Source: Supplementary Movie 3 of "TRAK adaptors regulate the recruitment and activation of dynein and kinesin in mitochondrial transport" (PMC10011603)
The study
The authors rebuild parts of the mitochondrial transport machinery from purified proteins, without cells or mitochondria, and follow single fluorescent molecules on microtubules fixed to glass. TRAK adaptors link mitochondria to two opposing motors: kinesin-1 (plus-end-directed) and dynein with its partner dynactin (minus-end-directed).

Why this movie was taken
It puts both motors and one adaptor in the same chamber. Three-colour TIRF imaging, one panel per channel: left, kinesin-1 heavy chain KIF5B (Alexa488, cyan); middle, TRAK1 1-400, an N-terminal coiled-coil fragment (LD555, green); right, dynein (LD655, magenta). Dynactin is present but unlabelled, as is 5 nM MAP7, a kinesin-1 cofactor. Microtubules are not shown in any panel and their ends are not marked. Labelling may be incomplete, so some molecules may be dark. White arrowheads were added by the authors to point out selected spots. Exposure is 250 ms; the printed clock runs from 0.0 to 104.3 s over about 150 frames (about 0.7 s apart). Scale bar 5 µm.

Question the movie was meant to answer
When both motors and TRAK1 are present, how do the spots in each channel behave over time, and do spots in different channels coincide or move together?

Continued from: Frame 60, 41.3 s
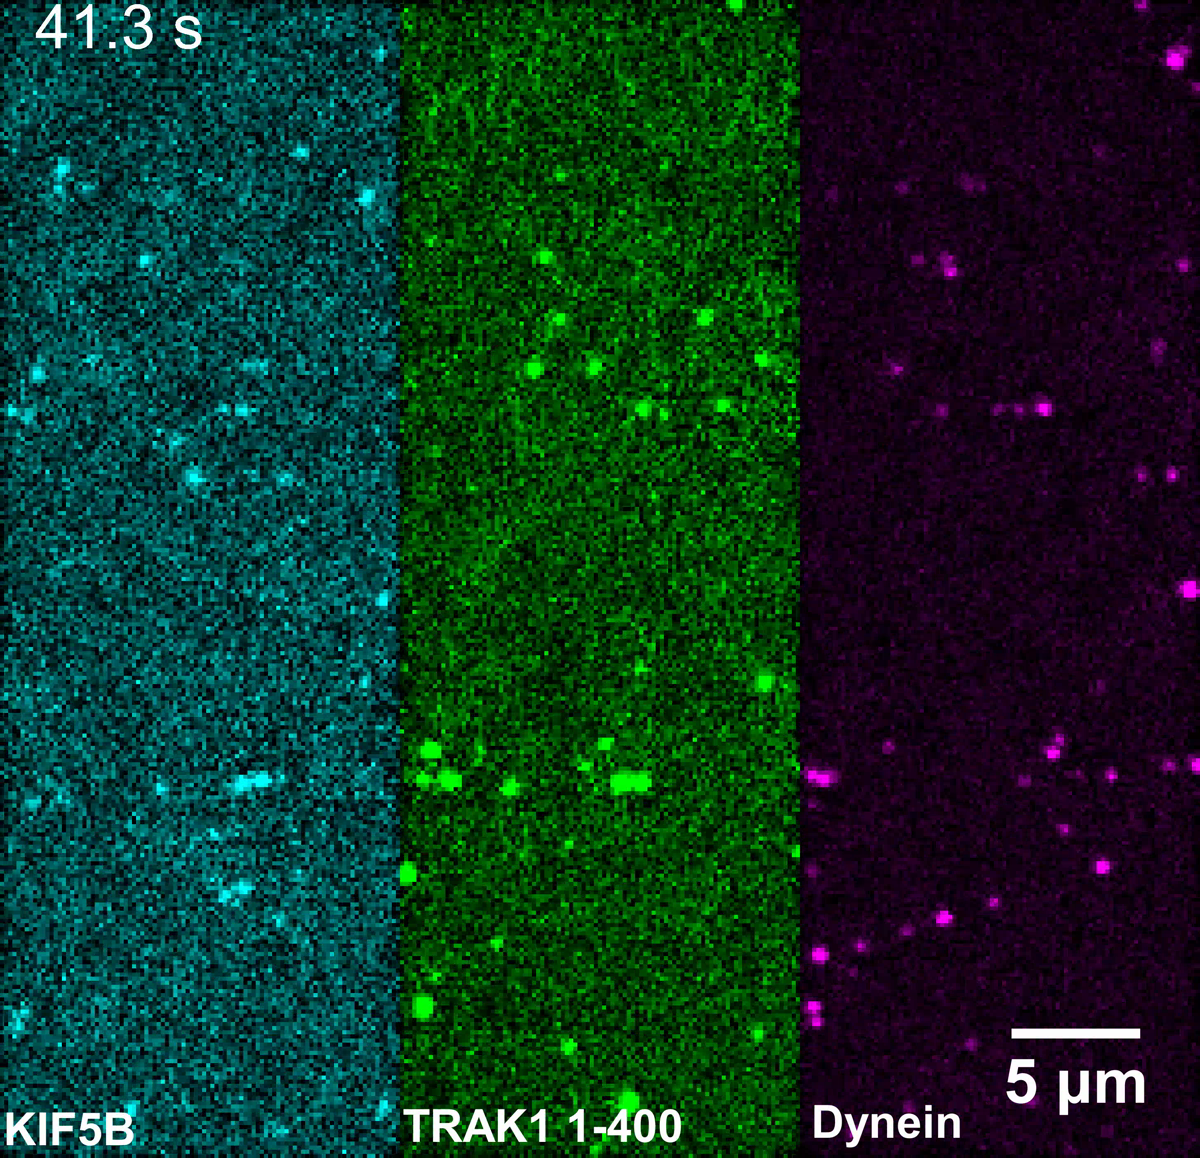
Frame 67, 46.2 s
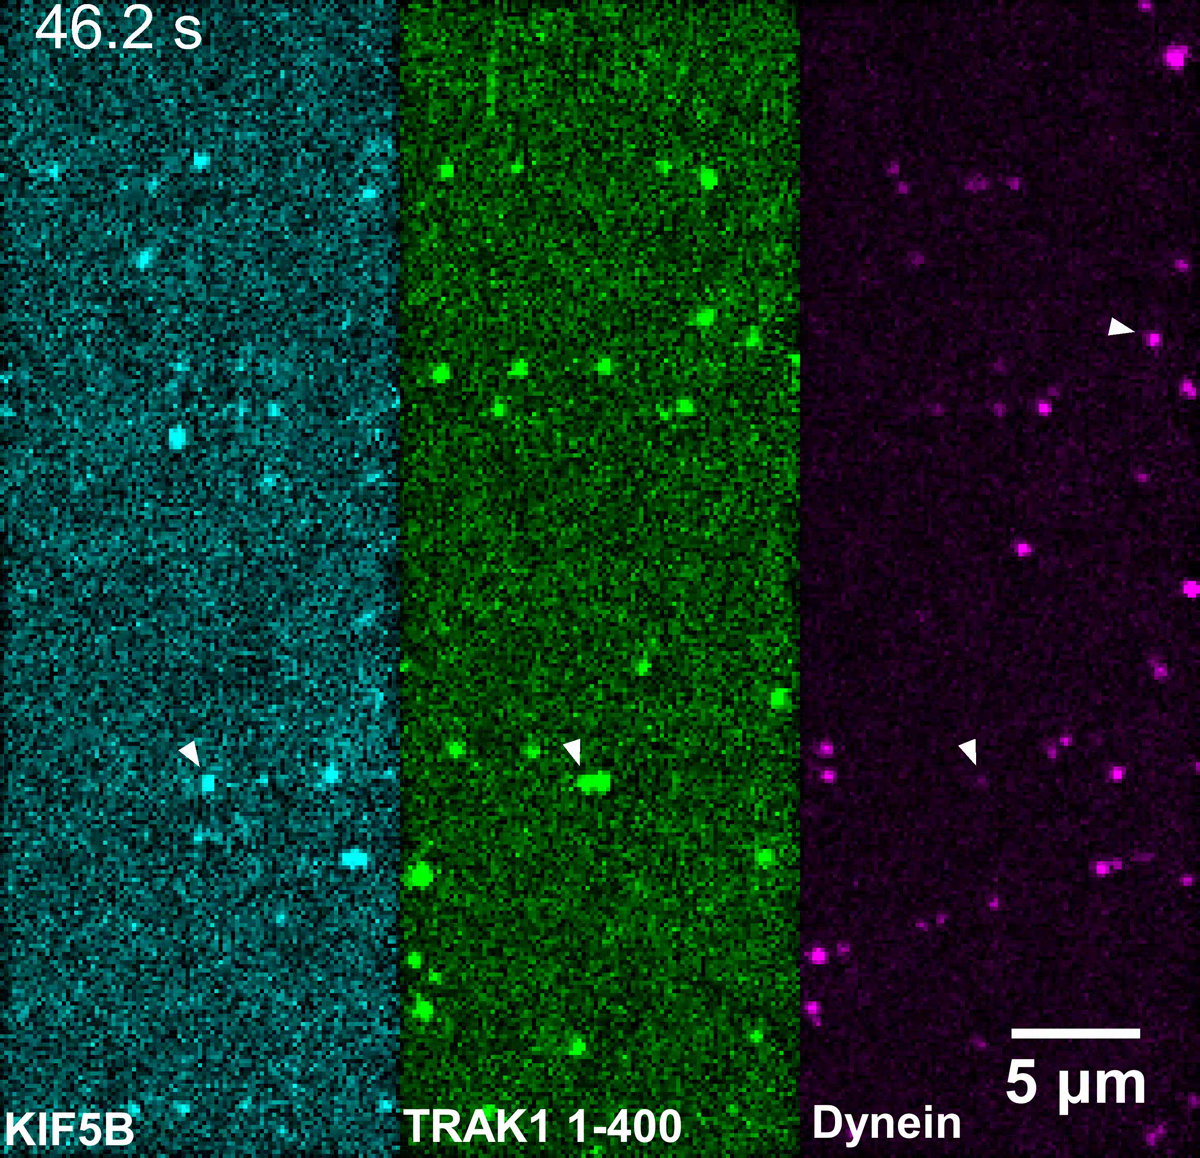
A second candidate complex of TRAK1 with both motors sets off, from the bright TRAK1 site in the lower cluster. The site stays put until 43.4 s. By 44.8 s its two closely spaced TRAK1 signals have begun to move together, and they advance about 1.4 µm by 46.2 s. KIF5B follows just behind at about 0.7 µm/s, and a faint dynein appears slightly ahead, matching the exposure lag seen before. The site was therefore stalled rather than permanently stuck. This run is slower than the earlier three-protein run, perhaps because of resistance from dynein or the extra TRAK1, but it is still short.

On the row above the original one, TRAK1 and a faint dynein run together from about 42.0 s, some 5 µm at 1.2 µm/s, with no KIF5B keeping pace. They go the same way as the KIF5B runs on that row, so a dark kinesin probably carries the dynein.

On a slanting track below, KIF5B runs the opposite way for nearly 5 µm at about 1 µm/s. TRAK1 accompanies it over at least the last 1.4 s, with no clearly co-moving dynein, so kinesin probably drives this pair.

The newly marked dynein, higher up, coincides with TRAK1 from about 42.0 s but barely moves and lacks clear KIF5B. It may be paused or stuck.

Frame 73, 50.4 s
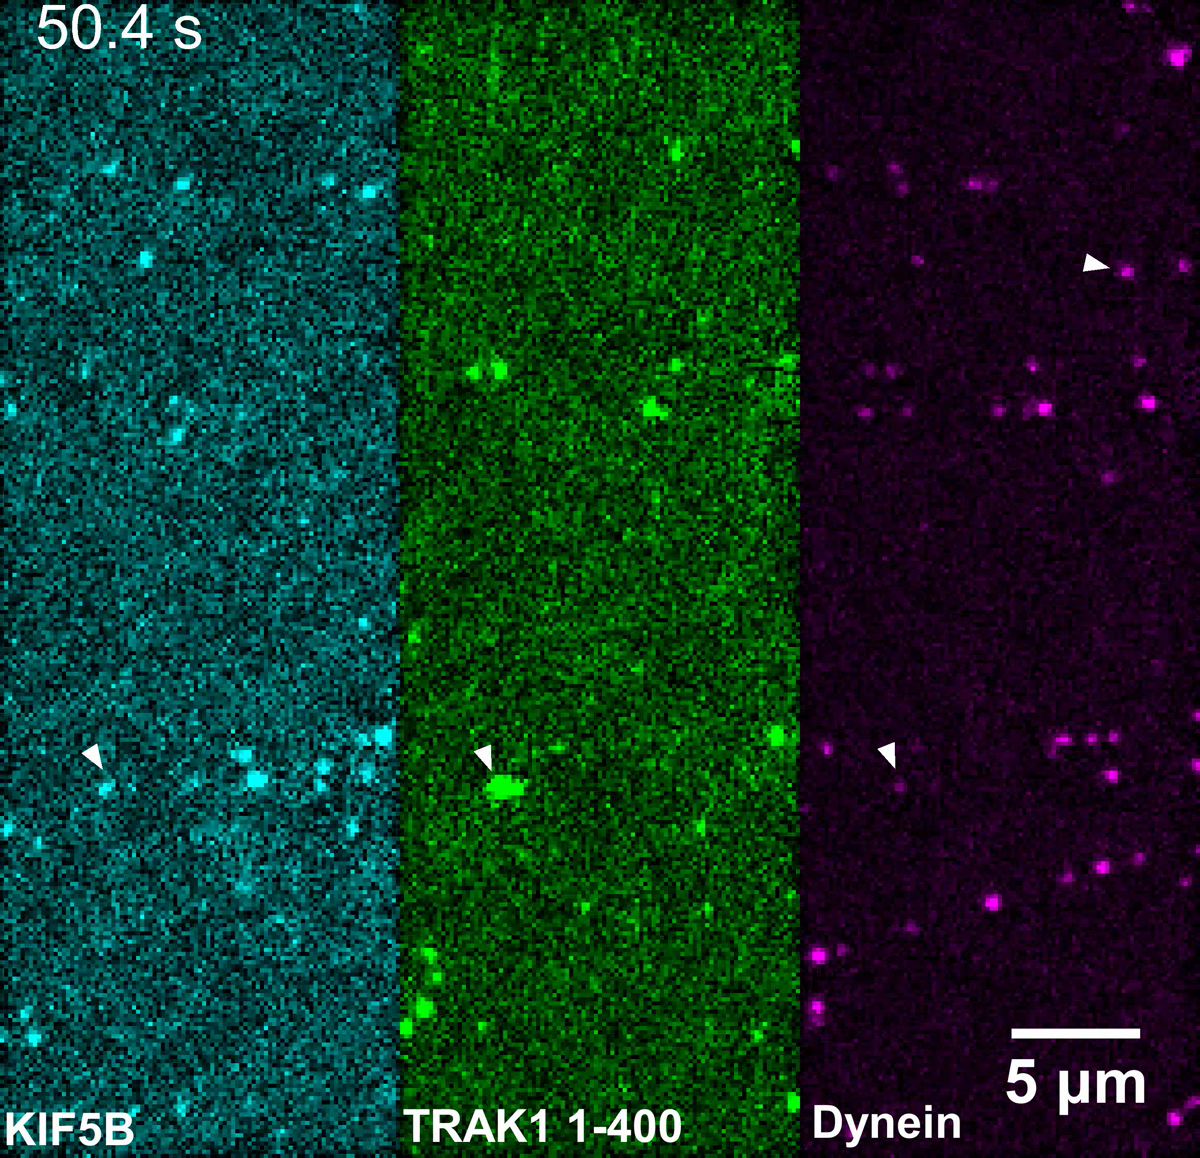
TRAK1's second complex now proves to be a sustained three-protein run, again one-way. KIF5B, TRAK1 and dynein all advance 3-4 µm along the lower-cluster track, averaging about 0.8-0.95 µm/s with no reversal, which brings the joint run to about 5 µm. This strengthens the tentative call made at 46.2 s; dynein is faint but matches TRAK1 throughout. The two TRAK1 signals stay together and largely merge, so two complexes may be travelling close together or linked. The direction is that of the KIF5B-TRAK1 pair that used this row earlier, so kinesin probably drives.

The TRAK1-dynein pair on the row above the original one covers another 4 µm at about 1.1 µm/s, catching up with a KIF5B that walks the same way more slowly.

Higher up, a dynein runs along a steep, curved track at about 1.2 µm/s without visible TRAK1 or KIF5B. A second dynein comes up from behind at 46.9-47.6 s, meets the marked one by 48.3 s, and one dynein continues at the same pace, so the runner probably passed through the parked site; the parked dynein and its TRAK1 are lost there. KIF5B ran the same way along this curve at about 36-41 s. A dark kinesin is therefore plausible, as is a dark TRAK1.

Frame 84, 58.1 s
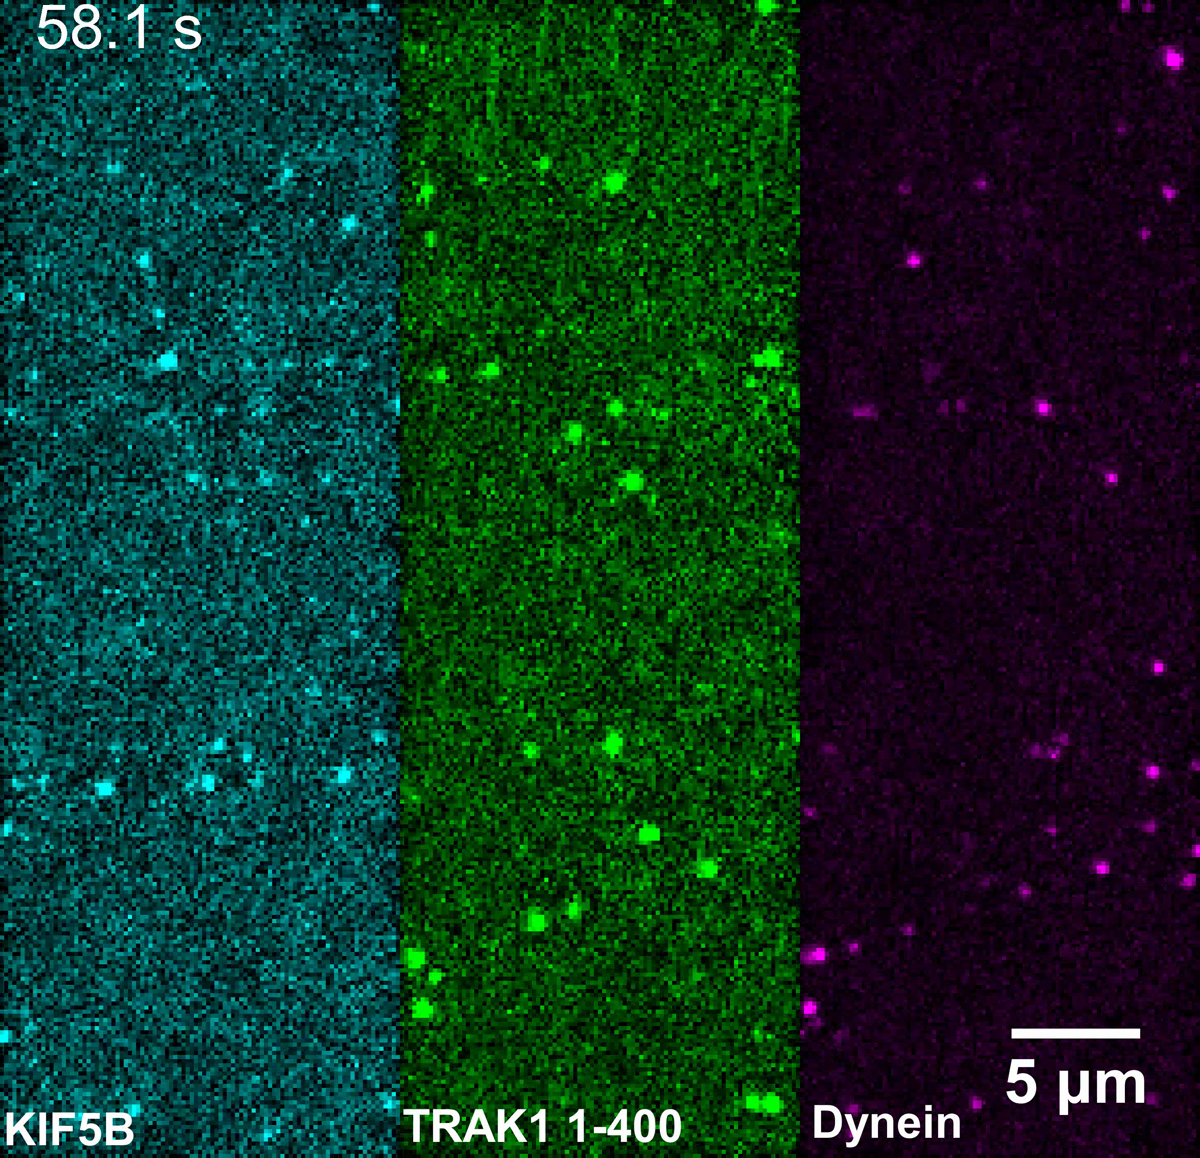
TRAK1's second three-protein complex keeps both motors aboard to the field edge, while a KIF5B-TRAK1 pair without detectable dynein shows that its slower pace needs no dynein drag. The complex advances another 4 µm at about 0.9 µm/s by 54.6 s, bringing its joint run to roughly 9 µm without reversal; KIF5B and dynein are both still with TRAK1 as it leaves. Its two TRAK1 signals separate near the edge, one trailing by about 1.3 µm, so they were travelling close together rather than stably linked. Just above, KIF5B and TRAK1 stay matched for about 6.5 µm in the same direction, at 0.84 µm/s, past parked dyneins. Kinesin probably drives this pair and the three-protein complex too.

The TRAK1-dynein pair on the row above the original one reaches the edge at about 53.2 s, after about 13 µm together at 1.2 µm/s, still without a matching KIF5B.

The steep-track dynein runs about 3 µm farther, then halts by about 53.9 s where a KIF5B was already parked, at the visible end of that curved track. Another KIF5B climbs the same path the same way, at 0.85-1 µm/s and without visible TRAK1, and is near this end by 58.1 s. The site is probably the microtubule's plus end, and a dark kinesin probably carried that dynein, unless neighbouring microtubules are antiparallel.

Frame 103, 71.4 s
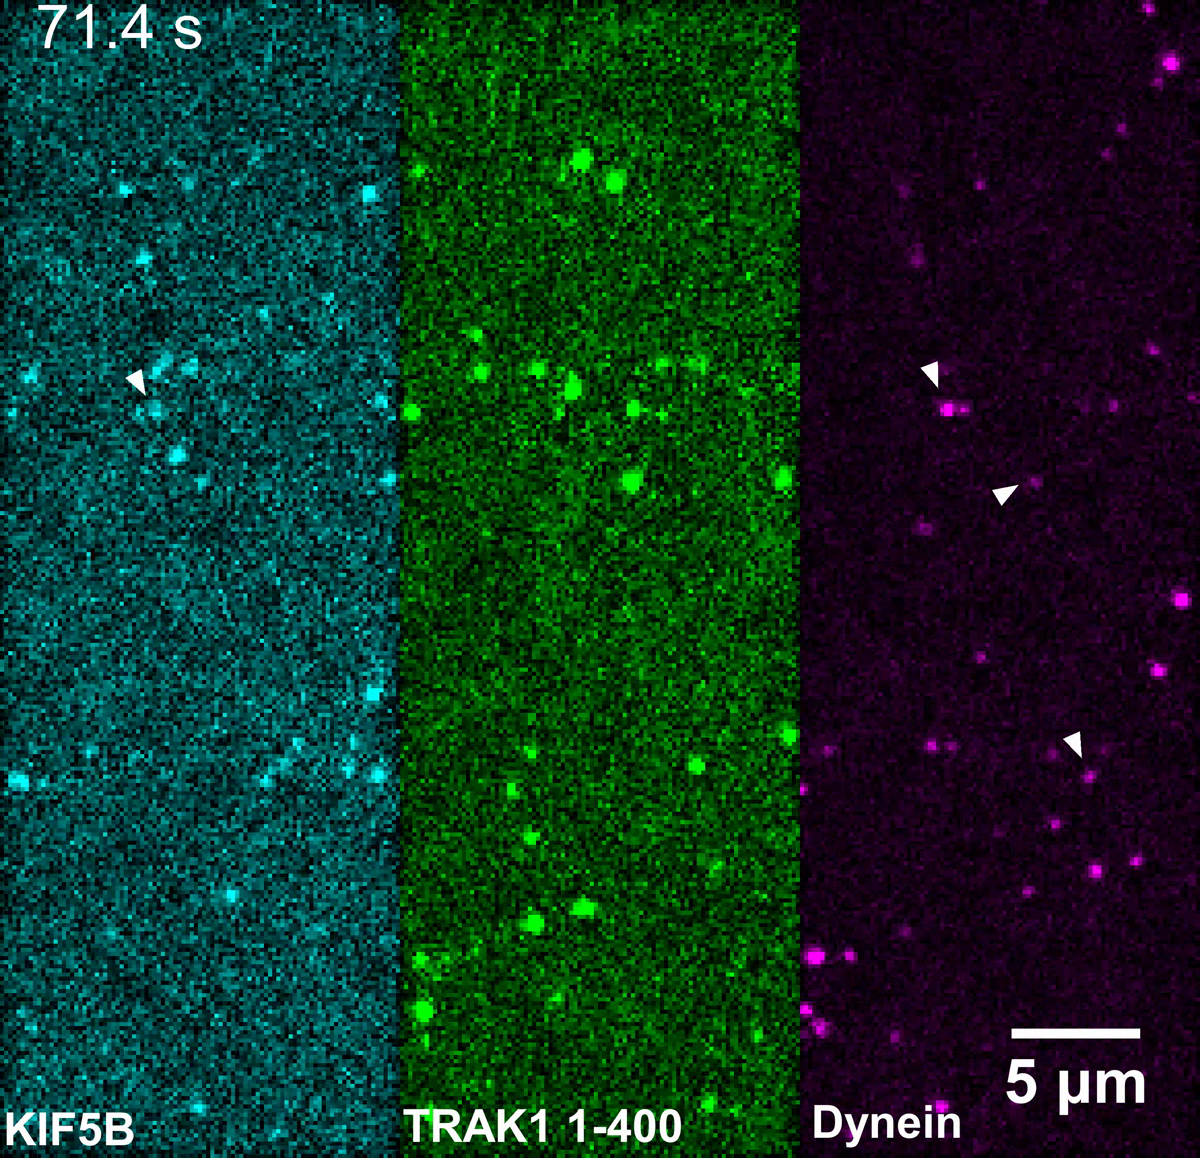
Kinesin-1 and dynein travel together again, but this time no TRAK1 can be seen linking them. Along the original row, KIF5B and dynein enter at about 60.9 s and advance about 9.5 µm by 71.4 s, at roughly 0.9 µm/s, with no reversal. KIF5B trails slightly, the usual exposure lag. No TRAK1 keeps the same position, so the adaptor is probably dark or bleached; direct motor contact is possible but not shown.

The pair crosses a parked dynein around 67 s that has gone by about 68 s, so an exchange of dynein there cannot be excluded. It then overtakes another, which stays behind. The pair goes the same way as a lone KIF5B that ran this row at about 29-41 s, so visible kinesin is the likely driver and dynein its passenger.

Just below, a bright TRAK1 runs about 1.2 µm/s and then turns onto a steep path. A KIF5B later does the same, so both probably follow one bent microtubule. On that lower row, a newly marked faint dynein coincides with TRAK1 at 71.4 s, only a candidate complex. Another dynein, in the lower cluster, moves about 2.8 µm in 2.1 s without a clear partner.

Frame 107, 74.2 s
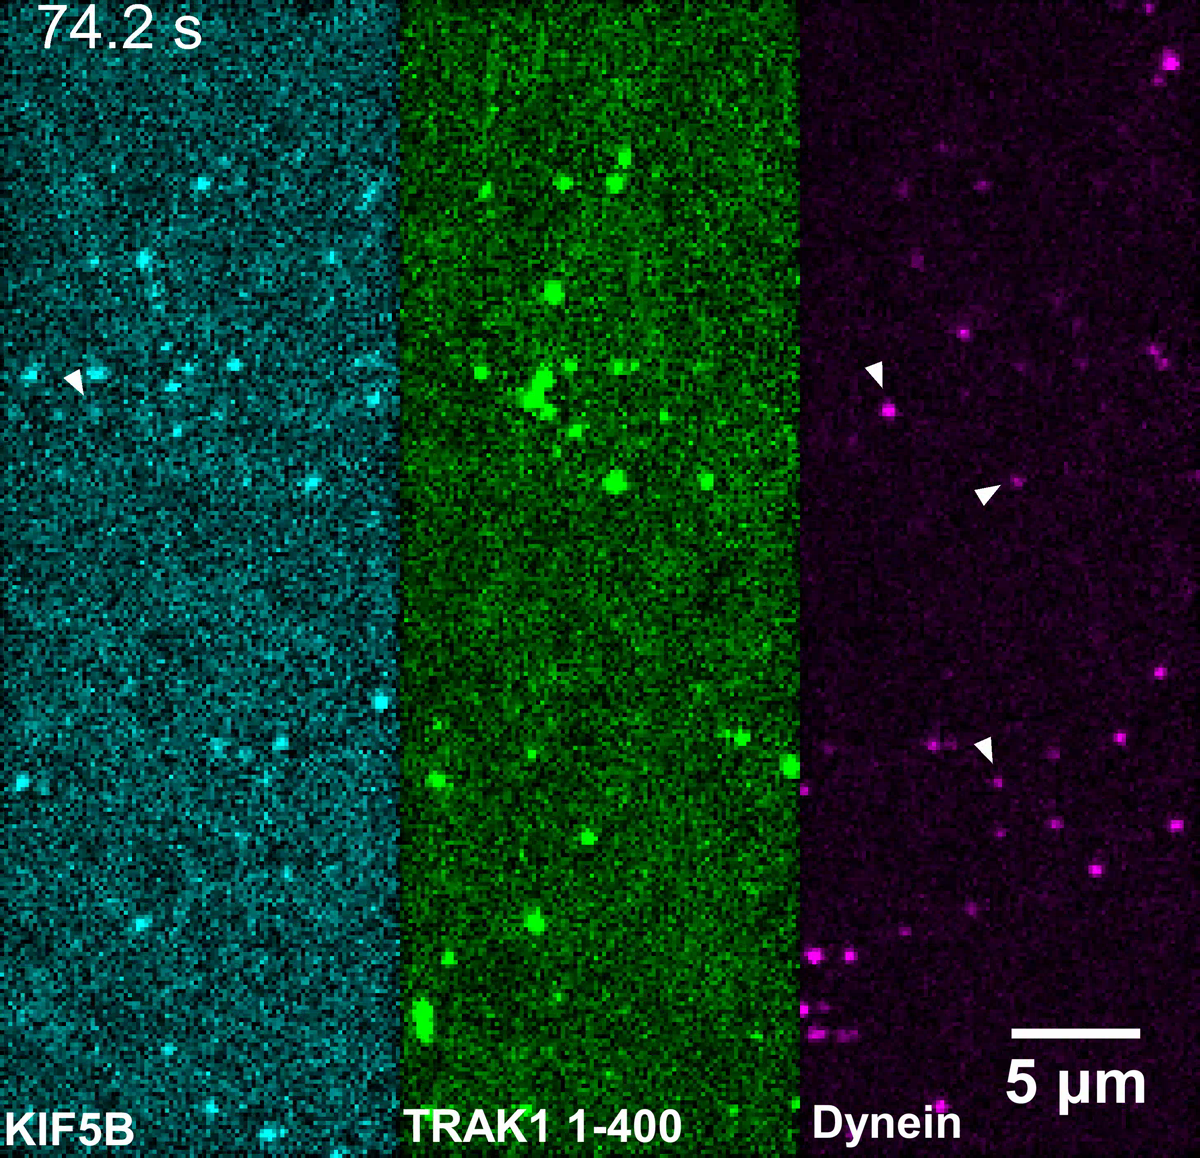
TRAK1 and dynein now travel together in both directions. On the row above the original one, a TRAK1-dynein pair runs against the traffic, about 4.5 µm at 1.2-1.3 µm/s from 70.7 to 74.2 s, matched at every time point. No KIF5B keeps pace with it. A KIF5B on the same row runs the other way meanwhile, as every fast KIF5B and TRAK1 run there has done. This is the best candidate so far for dynein-dynactin walking toward the minus end, although a hidden antiparallel microtubule with a dark kinesin remains possible.

On the middle row, the marked TRAK1 and dynein creep together about 0.7 µm, at only 0.25 µm/s, without clear KIF5B. Behind them, a KIF5B-TRAK1 pair runs the same way at about 1.1 µm/s with no visible dynein, narrowing the gap from about 6 to 3.5 µm. If both use one microtubule, a dark kinesin probably pulls the slow complex, with dynein resisting; a neighbouring antiparallel track or hindered dynein remains possible.

On the original row, KIF5B and dynein continue another 2.3 µm at about 0.85 µm/s, still without TRAK1. The marked lower dynein covers 3.5 µm at 1.3 µm/s without reliable TRAK1 or KIF5B, so its activating partner may be dark.

The bright TRAK1 cluster jumps across rows between time points, so it is probably an aggregate drifting in solution.

